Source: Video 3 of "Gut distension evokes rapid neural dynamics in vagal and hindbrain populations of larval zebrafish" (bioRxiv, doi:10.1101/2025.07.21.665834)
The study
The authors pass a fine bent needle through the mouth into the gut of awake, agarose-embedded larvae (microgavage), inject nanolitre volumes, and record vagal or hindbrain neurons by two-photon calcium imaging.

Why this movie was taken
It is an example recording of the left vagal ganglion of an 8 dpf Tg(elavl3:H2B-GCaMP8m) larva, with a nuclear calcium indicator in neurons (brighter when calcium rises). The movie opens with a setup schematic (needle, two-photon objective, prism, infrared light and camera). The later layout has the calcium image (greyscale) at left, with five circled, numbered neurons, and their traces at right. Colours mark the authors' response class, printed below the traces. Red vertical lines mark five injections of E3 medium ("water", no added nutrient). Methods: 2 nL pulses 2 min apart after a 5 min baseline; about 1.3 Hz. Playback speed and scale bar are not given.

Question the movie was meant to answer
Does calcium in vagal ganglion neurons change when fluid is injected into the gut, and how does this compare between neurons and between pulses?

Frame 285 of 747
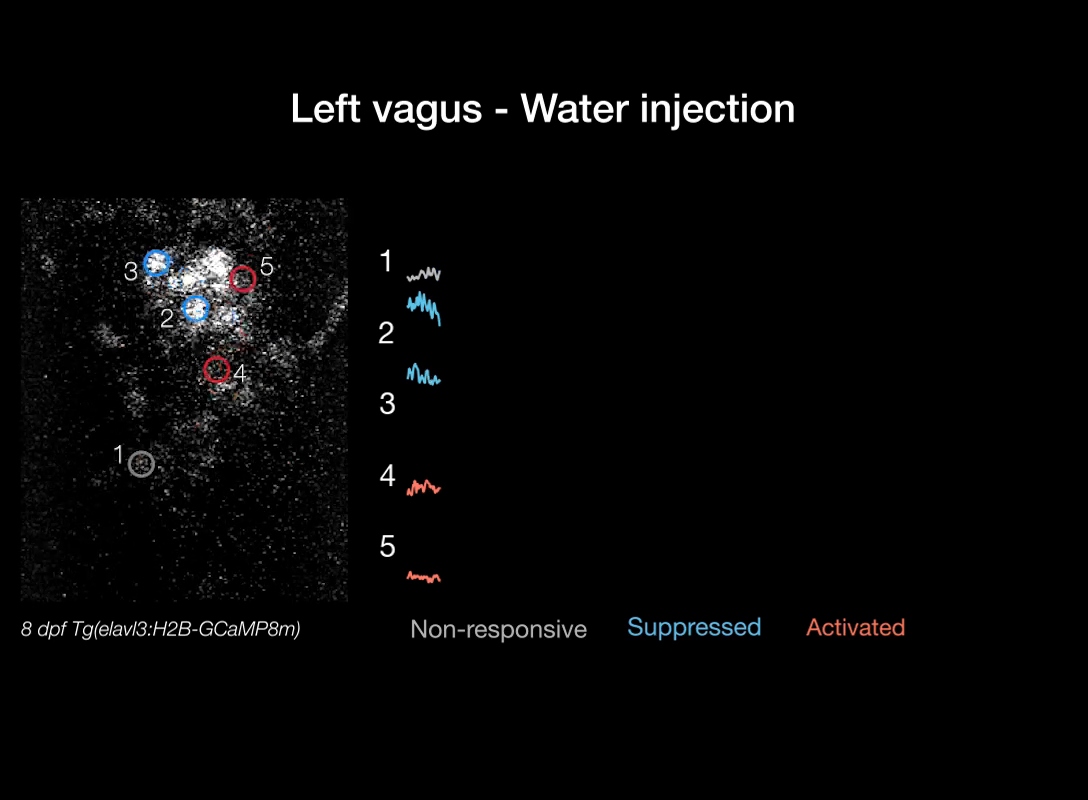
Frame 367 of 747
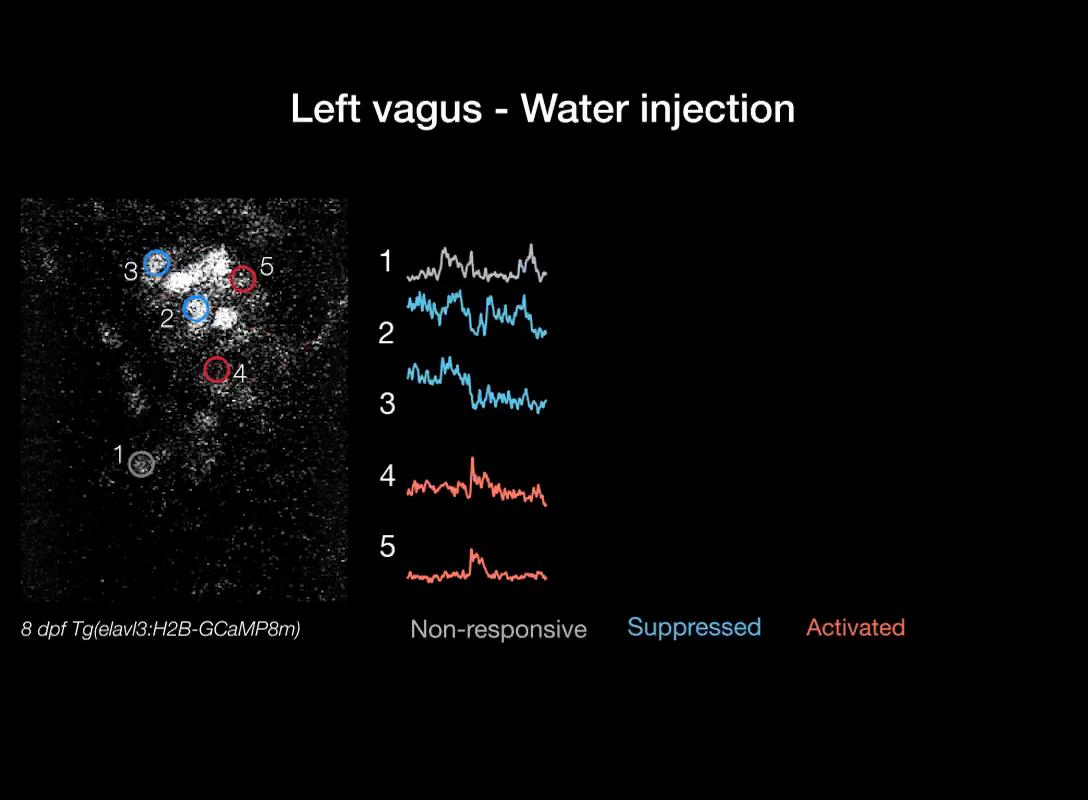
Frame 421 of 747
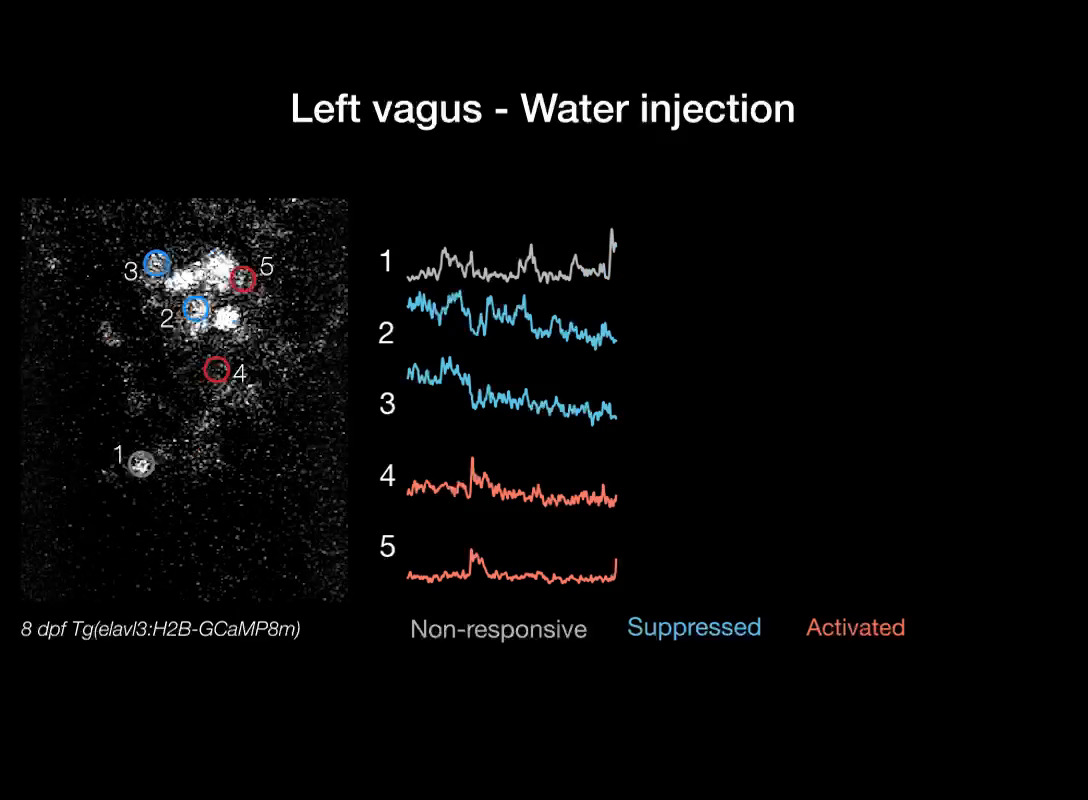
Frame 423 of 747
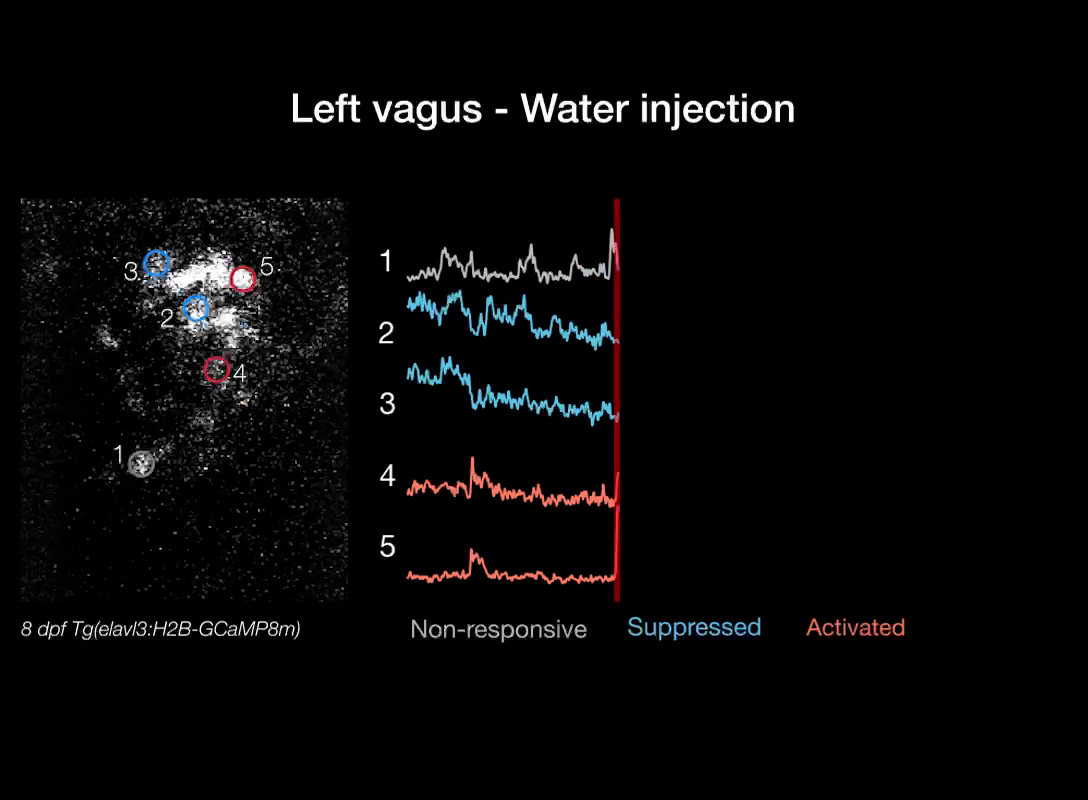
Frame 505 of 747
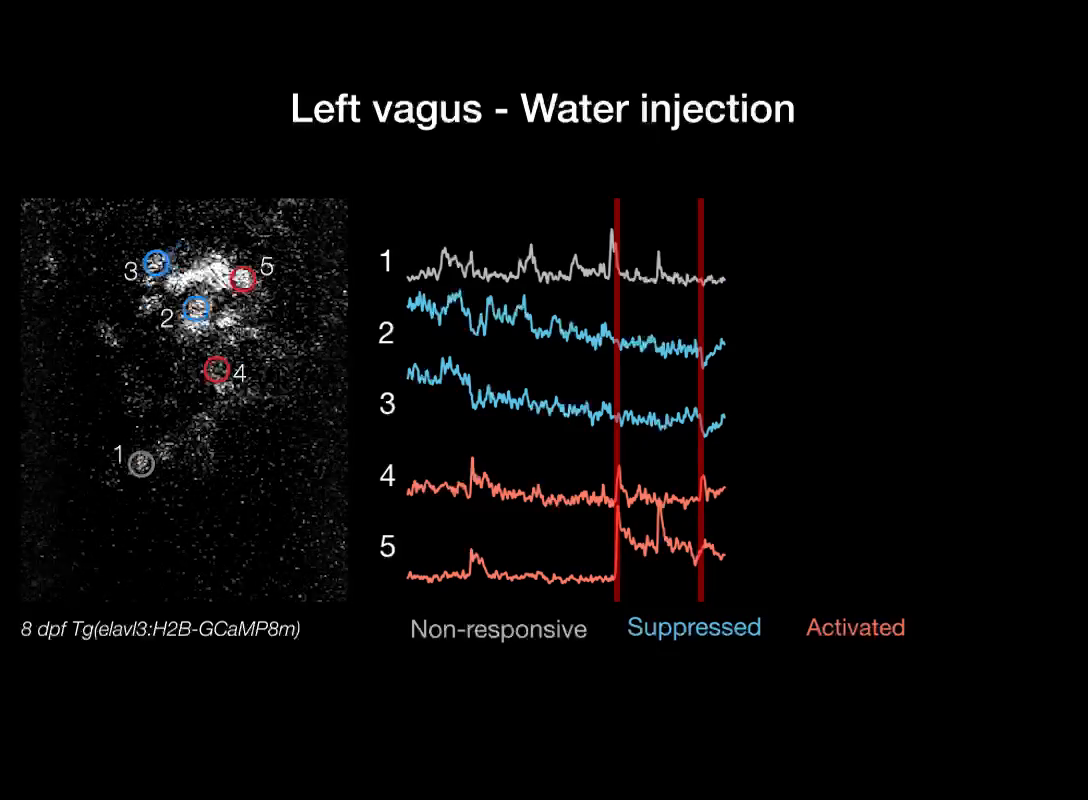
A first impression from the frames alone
A pre-injection event resembles the injection response, and part of the same ensemble recurs between pulses. Seen: near frames 304-322 neurons 4 and 5 rise abruptly, 2 and 3 fall, and unlabelled nuclei brighten, with no injection line. Near frame 525 neuron 5 and several of the same unlabelled nuclei brighten again, but 4 does not join and 2 and 3 do not drop sharply. Inference: internal events such as gut contractions or swallowing may recruit the same 'activated' and 'suppressed' endings as injected fluid, so these classes may report gut mechanical state rather than fluid itself. Recruitment of only a subset the second time argues for separable inputs. A struggle, needle shift or focal change remains possible.

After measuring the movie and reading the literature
Vagal-region neurons show injection-like events without an injection
In one fish, all four example neurons labelled as responding to gut injection changed together, in their labelled directions, about 3.5 minutes before the first logged injection, but three of the four seem to lie in a cap that may be the body-motion-sensing lateral line ganglion, so a gut cause is untested and a twitch or needle shift is at least as likely.

What was not tested comes first: no gut or body video accompanies this recording, cells carry no vagal or lateral line marker, and there is one fish. The cause therefore cannot be settled here.

What is seen is solid. About 209 s before the first logged pulse, 4 of 4 example neurons labelled as responsive change in their labelled direction: 4 and 5 rise, 2 and 3 fall. Neuron 2 is weak evidence, since it swings as much elsewhere. Neuron 3 falls more (-25.5 px) than at any of five pulses. In the pixels 4 of 37 nuclei exceed z=3, against at most 2 in 141 overlapping windows and 1 in 24 near-independent ones. A second strong event, 64 s after pulse 2, again raises neuron 5 and nucleus 206,119, but not neuron 4, and 2 and 3 do not fall. A weaker one follows pulse 1.

The claimed resemblance to injection is narrower than the first reader wrote. Event and pulse 1 correlate at 0.63 over all nuclei but 0.23 without the five author-chosen cells, which 17% of ordinary moments equal. The two strong unmarked events match each other better (0.43). Among 13 nuclei in the ganglion body only neuron 4 rises above threshold; the other 12 show no similarity to any pulse (r from -0.38 to 0.04).

Location suggests why. Neurons 2, 3 and 5 and 3 of the 4 rising nuclei lie in a dorsal cap that resembles the one Fig. 2D leaves outside the vagal outline. The supplement says that the posterior lateral line ganglion could not be separated and was included, and that injections typically shift the field. Lateral line afferents are tonically active, oppositely tuned and partly silenced by movement. A twitch or needle shift could produce both signs. Against this, I measured no clear lower-field shift or focus change, although the authors motion-correct their data, and the same proxies are flat at pulse 1. A few persistent steps still look positional. A gut event remains possible through neuron 4.

The paper appears to plot these events without comparing them with pulses: Fig. S5D seems to be neuron 5 and Fig. S4A resembles neuron 4. Fig. 5E shows similar variability. Its text nevertheless calls observed activity stimulus-dependent and time-locked, and its heatmaps exclude these times. Video 4 shows no such pattern before pulse 1.

Verdict: event confirmed; gut-state reading undecided and weaker than proposed. The deciding test is the same comparison on marked vagal cells, with infrared gut and body video, and with paralysis or lateral line ablation.

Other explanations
1. Internal gut event (contraction, swallow, reflux) recruiting the same vagal endings, about 20%. For: neuron 4, below the cap, is the only ROI above z=3 at all 5 pulses, and it joins E1; two later events come 58 and 64 s after pulses. Against: only 1 of 13 body ROIs rises; the other 12 show no resemblance; neuron 4 misses E2; no gut view.
2. Unlogged release or needle leak, about 10%. For: in 35.7% of experiments a voltage signal failed to trigger the injector, so command and delivery can differ. Against: those are missing, not extra, injections.
3. Coincident independent firing, or a central/state change, about 15%. For: neuron 2 fluctuates anyway and few cells are involved. Against: four ROIs together versus at most two otherwise (1 in 24 near-independent windows).
4. Focal change alone, about 10%. For: lasting steps (206,119 goes 182 to 245 and returns to 190 only at pulse 1; 116,201 falls, z=-3.8; neuron 3 stays low). Against: neurons 4 and 5 rise and decay; four focus proxies are flat.

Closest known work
Nearest opened: PMC8530527: posterior lateral line ganglion afferents of larval zebrafish fall to about 50% spike rate in swim bouts, while reafferent spikes are still expected. Same: candidate ganglion and mixed effect of self-motion. Differs: electrophysiology, brief suppression, no gut injection.
PMC6947483 (opened): motor activity suppresses spontaneous and evoked lateral line hair-cell output, by polarity. Differs: synapses, fish that cannot move, no gut stimulus.
PMC10790314, PMC12019601 (abstracts only, not opened in full): mouse vagal sensory calcium imaging.
Left as new: only that, in one gut-injection recording, unmarked events recruit the example 'activated' and 'suppressed' cells. No paper found that compares these ensembles in larval zebrafish, in a limited search.

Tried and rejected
Fixed-band digitisation mixed neighbouring traces, replaced by gap-splitting. First registration failed, rerun with an imposed shift. Video 4 pulse correlations are inflated because each pulse is in its own template; only the absence before pulse 1 is used. Events were chosen for being large, and the 141 windows overlap, so time-based fractions are descriptive. Removing neuron 4 from the body set abolished the E1-pulse similarity, which went against the gut-state reading. Focus proxies were flat at E1 but also at pulse 1, where the authors say movement is typical, so they cannot exclude or show movement. 'Separable inputs' rests on two strong events. Literature searches in checks gave nothing closer.

